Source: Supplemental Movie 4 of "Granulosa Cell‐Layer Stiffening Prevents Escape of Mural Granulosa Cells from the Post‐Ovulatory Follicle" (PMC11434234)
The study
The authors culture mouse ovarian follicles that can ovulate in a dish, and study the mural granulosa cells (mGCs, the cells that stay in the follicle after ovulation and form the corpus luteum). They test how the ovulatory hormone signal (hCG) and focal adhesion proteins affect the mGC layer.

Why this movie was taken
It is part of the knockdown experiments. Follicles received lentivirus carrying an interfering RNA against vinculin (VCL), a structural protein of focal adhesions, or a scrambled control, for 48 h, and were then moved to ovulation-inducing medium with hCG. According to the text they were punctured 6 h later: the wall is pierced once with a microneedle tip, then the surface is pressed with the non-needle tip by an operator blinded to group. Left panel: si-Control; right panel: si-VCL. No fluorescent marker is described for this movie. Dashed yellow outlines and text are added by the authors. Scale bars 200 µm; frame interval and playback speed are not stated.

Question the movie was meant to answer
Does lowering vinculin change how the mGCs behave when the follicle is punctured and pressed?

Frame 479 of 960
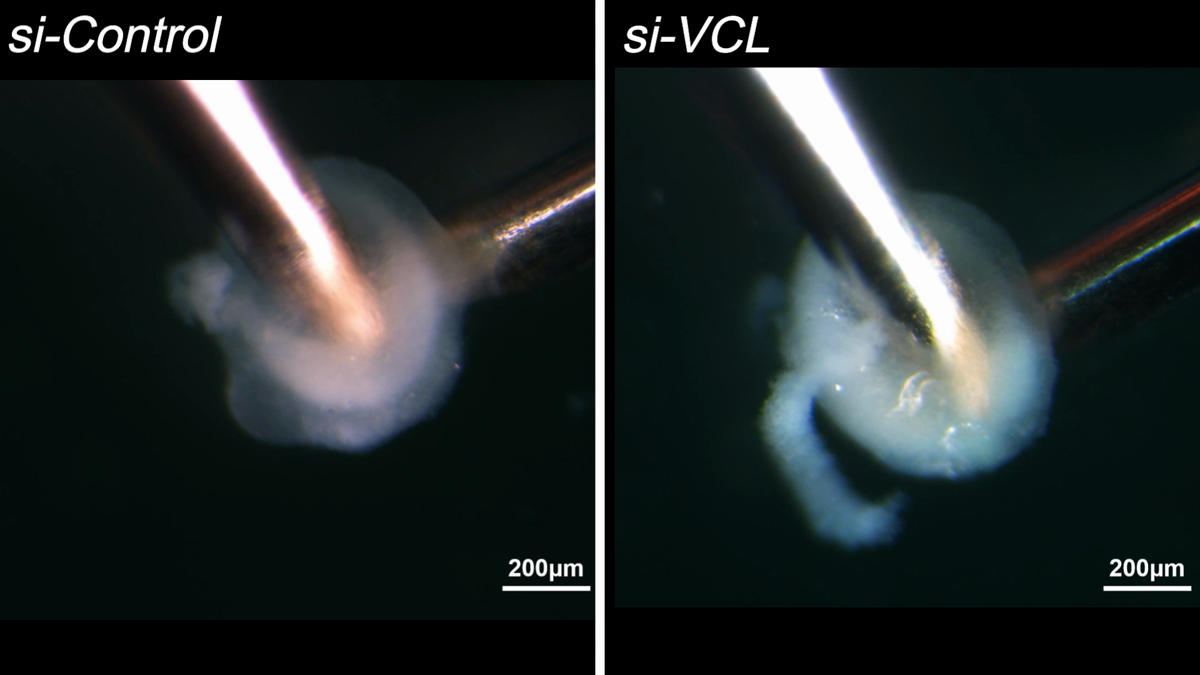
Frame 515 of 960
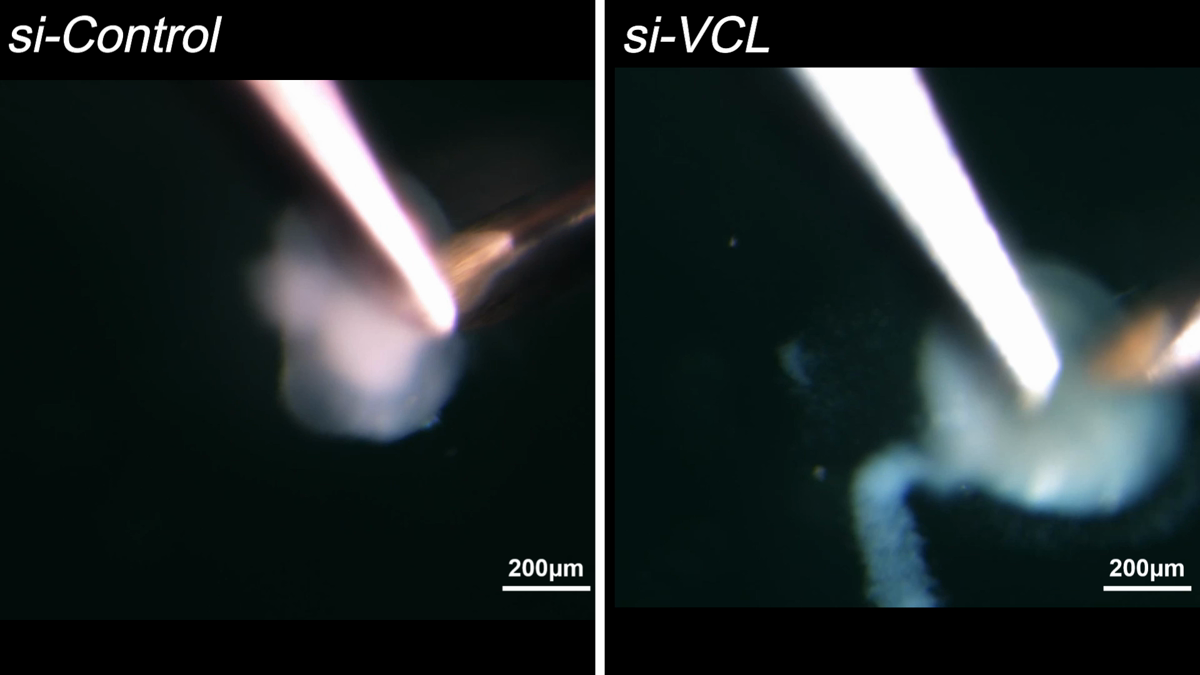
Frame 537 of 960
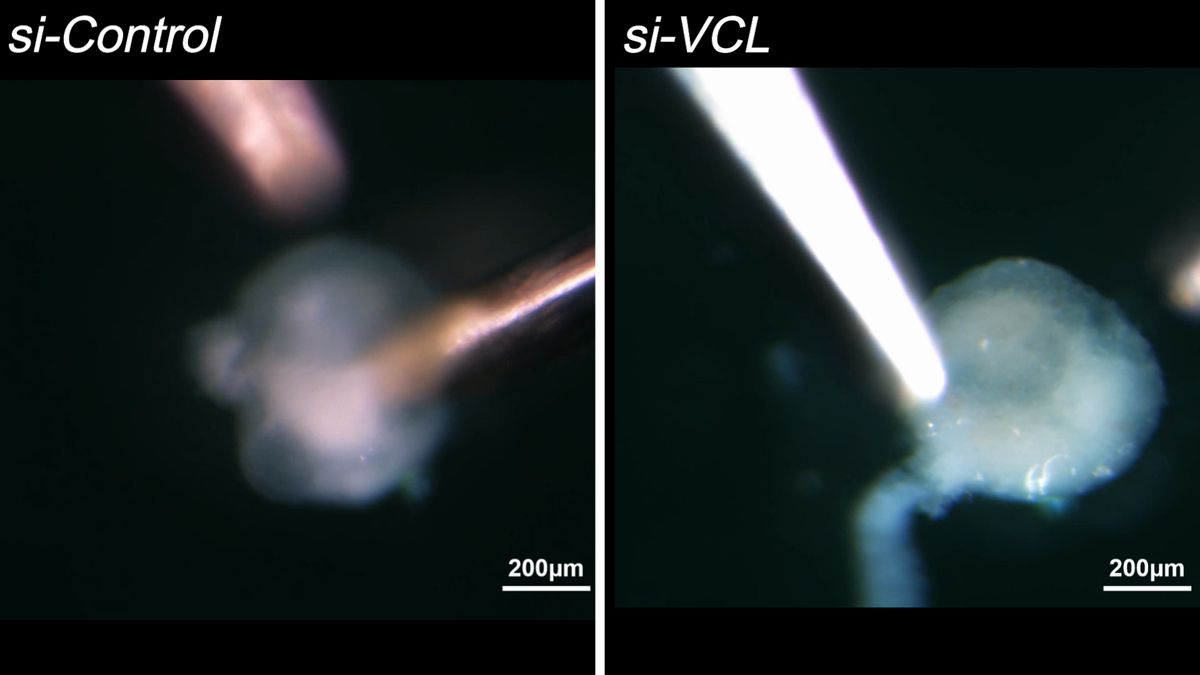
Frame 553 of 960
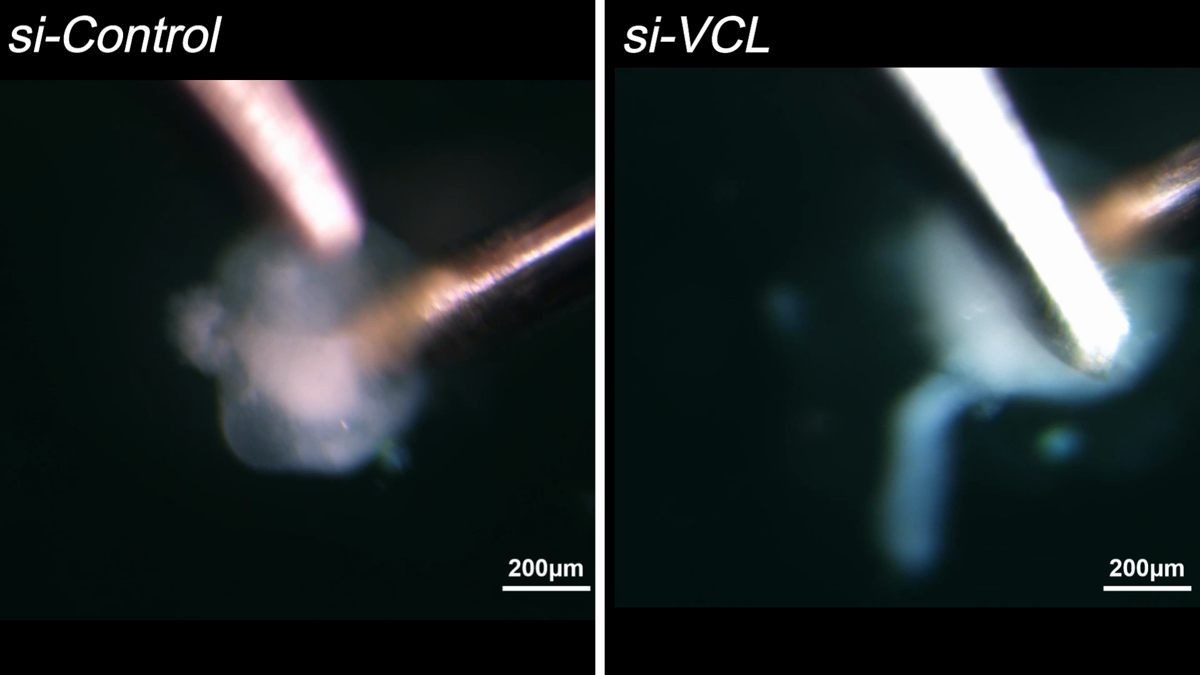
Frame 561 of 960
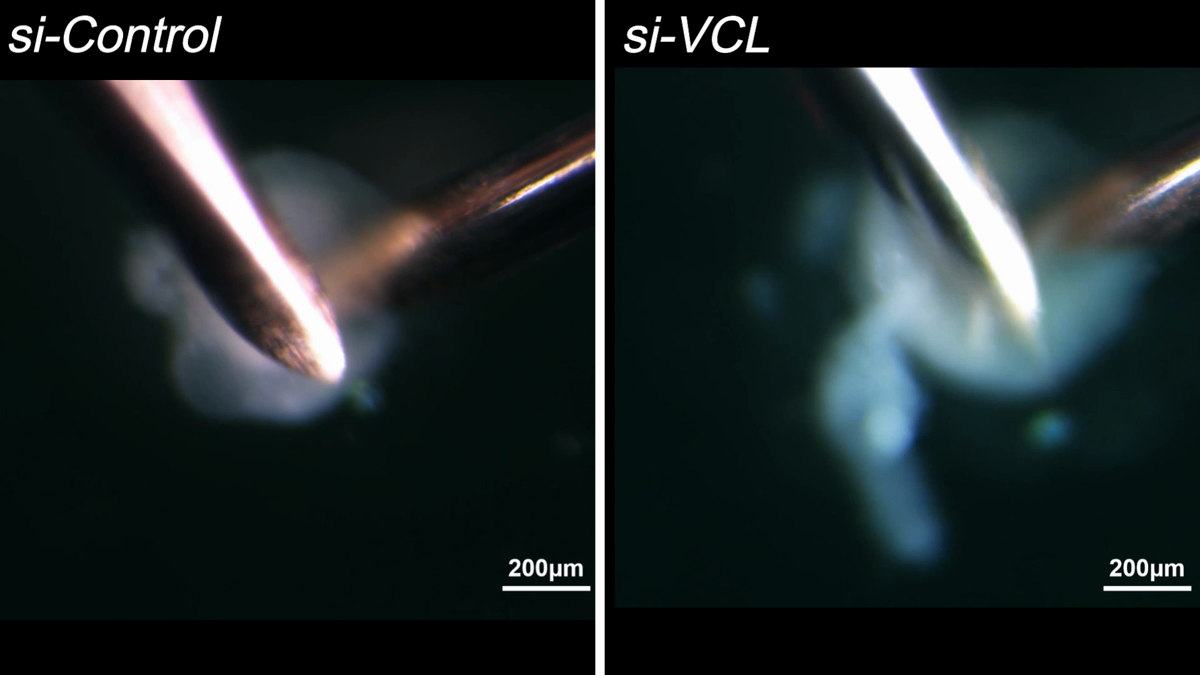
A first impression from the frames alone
Vinculin-depleted mGCs leave as one connected cord, not as loose cells. Seen: the escaped tissue emerges, is dragged, buckled, looped and refolded over several presses, with no clear break, and reaches roughly 1.5 mm along its bends. Known: vinculin serves focal adhesions and also cadherin junctions, so knockdown could have weakened both. Inference: wall anchorage failed before cell-cell or matrix cohesion, so the two may depend on vinculin to different degrees in hCG-treated mGCs. Retained basement membrane or hyaluronan-rich matrix could also hold the cord together. One follicle; knockdown level is not shown here.

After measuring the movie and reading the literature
Soft follicle lining squeezes out as a rope
In one filmed follicle with reduced vinculin, the lining cells squeezed out mostly as one soft rope, but one untreated follicle did much the same before the ovulation signal and vinculin-reduced lining falls apart when shaken, so the rope does not show that cell-to-cell sticking was spared.

What is missing comes first. Nobody measured wall anchorage, cord strength, hole size or the material holding the cord together, and the pixels cannot supply them. There is one si-VCL movie and one si-VCL follicle in it.

The observation is largely right. Tissue leaves the puncture within frames 247-255 and lengthens with pressing, including a second folded stretch at 557-563, then moves as one body to frame 693. In 3 of 3 measured frames the cord is one dominant component up to +60 grey levels; shortest path 1.14 mm, total skeleton about 1.8-2.1 mm, median width 93-102 um. The stated 1.5 mm lies between these bounds. Release is not solely as a cord: a separate fragment (2.3% of the cord's area), a cloudy piece and uncounted specks lie around it, and one small piece may be separate at the end.

The inference that anchorage failed before cohesion is not supported. An untreated follicle punctured before hCG (n = 1, Movie S1) also releases a looped, mostly connected rope, and Figure 1C shows an elongated H0 piece that shaking scatters. A rope can therefore form without knockdown. The paper also applies a stronger test: after one minute at 700 rpm, si-VCL layers disintegrate while controls hold (Figure 3D, five repeats by its caption). Cohesion under shaking thus falls with vinculin. One caution: stiff tissue had to be dug out by repeated puncture and pulling, so handling may differ. Focal adhesion proteins are reported throughout the layer (text), so wall anchorage and tissue cohesion are not cleanly separate.

Some results go against my reading. Only 2 of 4 easily releasing follicles made a rope: si-TLN1 gave a lobed mass and the double knockdown a gappy chain. The si-VCL cord is also optically more continuous than the H0 rope, which sheds a large piece at +45, or the double-knockdown chain, which breaks up at +30. Brightness, focus and magnification differ, so I claim no ranking. H1 and H6 clumps can be elongated too.

The nearest paper is the source itself; it already shows coherent release. That vinculin serves both adhesion types, separably, is reviewed in PMC5501900; N-cadherin's part in granulosa cohesion is in PMC12306970. What is left as new is a description of one cord.

I commit to ordinary extrusion of soft tissue at about 75%; extrusion as the cause of the shape is inferred. The first reader's reading stands at about 10%, a matrix or sleeve at about 10%, overlap at about 5%.

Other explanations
(1) Wall anchorage lost while cell-cell or matrix cohesion is relatively spared (the first reader's reading), about 10%. For: the cord survives dragging and refolding, and is optically more continuous than the H0 rope or double-knockdown chain. Against: Figure 3D shows cohesion falls under shaking; an H0 rope needs no knockdown; focal adhesion proteins are reported throughout the layer, not only at the wall. Untested: anchorage itself. (2) Basement membrane sleeve or hyaluronan-rich matrix as the main cause of continuity, about 10%. For: not stained, so not excluded. Against a sleeve: the surface is ragged. It could also be the residual cohesion in the best explanation. (3) Optical overlap of separate pieces, about 5%. For: touching loops and a possibly separate piece in frames 705-721. Against: the body moves and deforms together from frame 563 to 693.

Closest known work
Nearest: PMC11434234 (source, opened). Same: this experiment, easy release, coherent tissue in Figures 1C and 3C. Differs: no comment on cord continuity; its shaking result runs against spared cohesion. Left as new: only the description that this one si-VCL cord stayed optically continuous through several presses. PMC5501900 (opened, passages): vinculin loss impairs both cell-matrix and cell-cell adhesion, removal from adherens junctions alone lowers cell-cell adhesion, and Y822 phosphorylation separates the roles; the idea of separable dependence is established, in other cells. PMC12306970 (opened, passages): N-cadherin-depleted granulosa areas show detached cells; no vinculin result was returned in the search and no puncture test was seen. PMC5610539 (abstract only): human granulosa cells isolated as 'mural sheets'. PMC11567896 and PMC11500180 (abstracts only): ex vivo mouse ovulation.

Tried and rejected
Splice or repeated-frame artefact as the source of the cord: rejected, although a freeze and duplicate frames exist. Fragment counts as a comparison between knockdowns: threshold-dependent, joined to needle and follicle, with unequal magnification and focus, so no ranking is claimed, though the raw counts favour the si-VCL cord as most continuous. A single cord length: replaced by bounds. Cord as vinculin-specific: not supported, since the one H0 follicle of Movie S1 makes one. Cord as the default of all soft tissue: withdrawn, since only 2 of 4 easily releasing follicles show it.

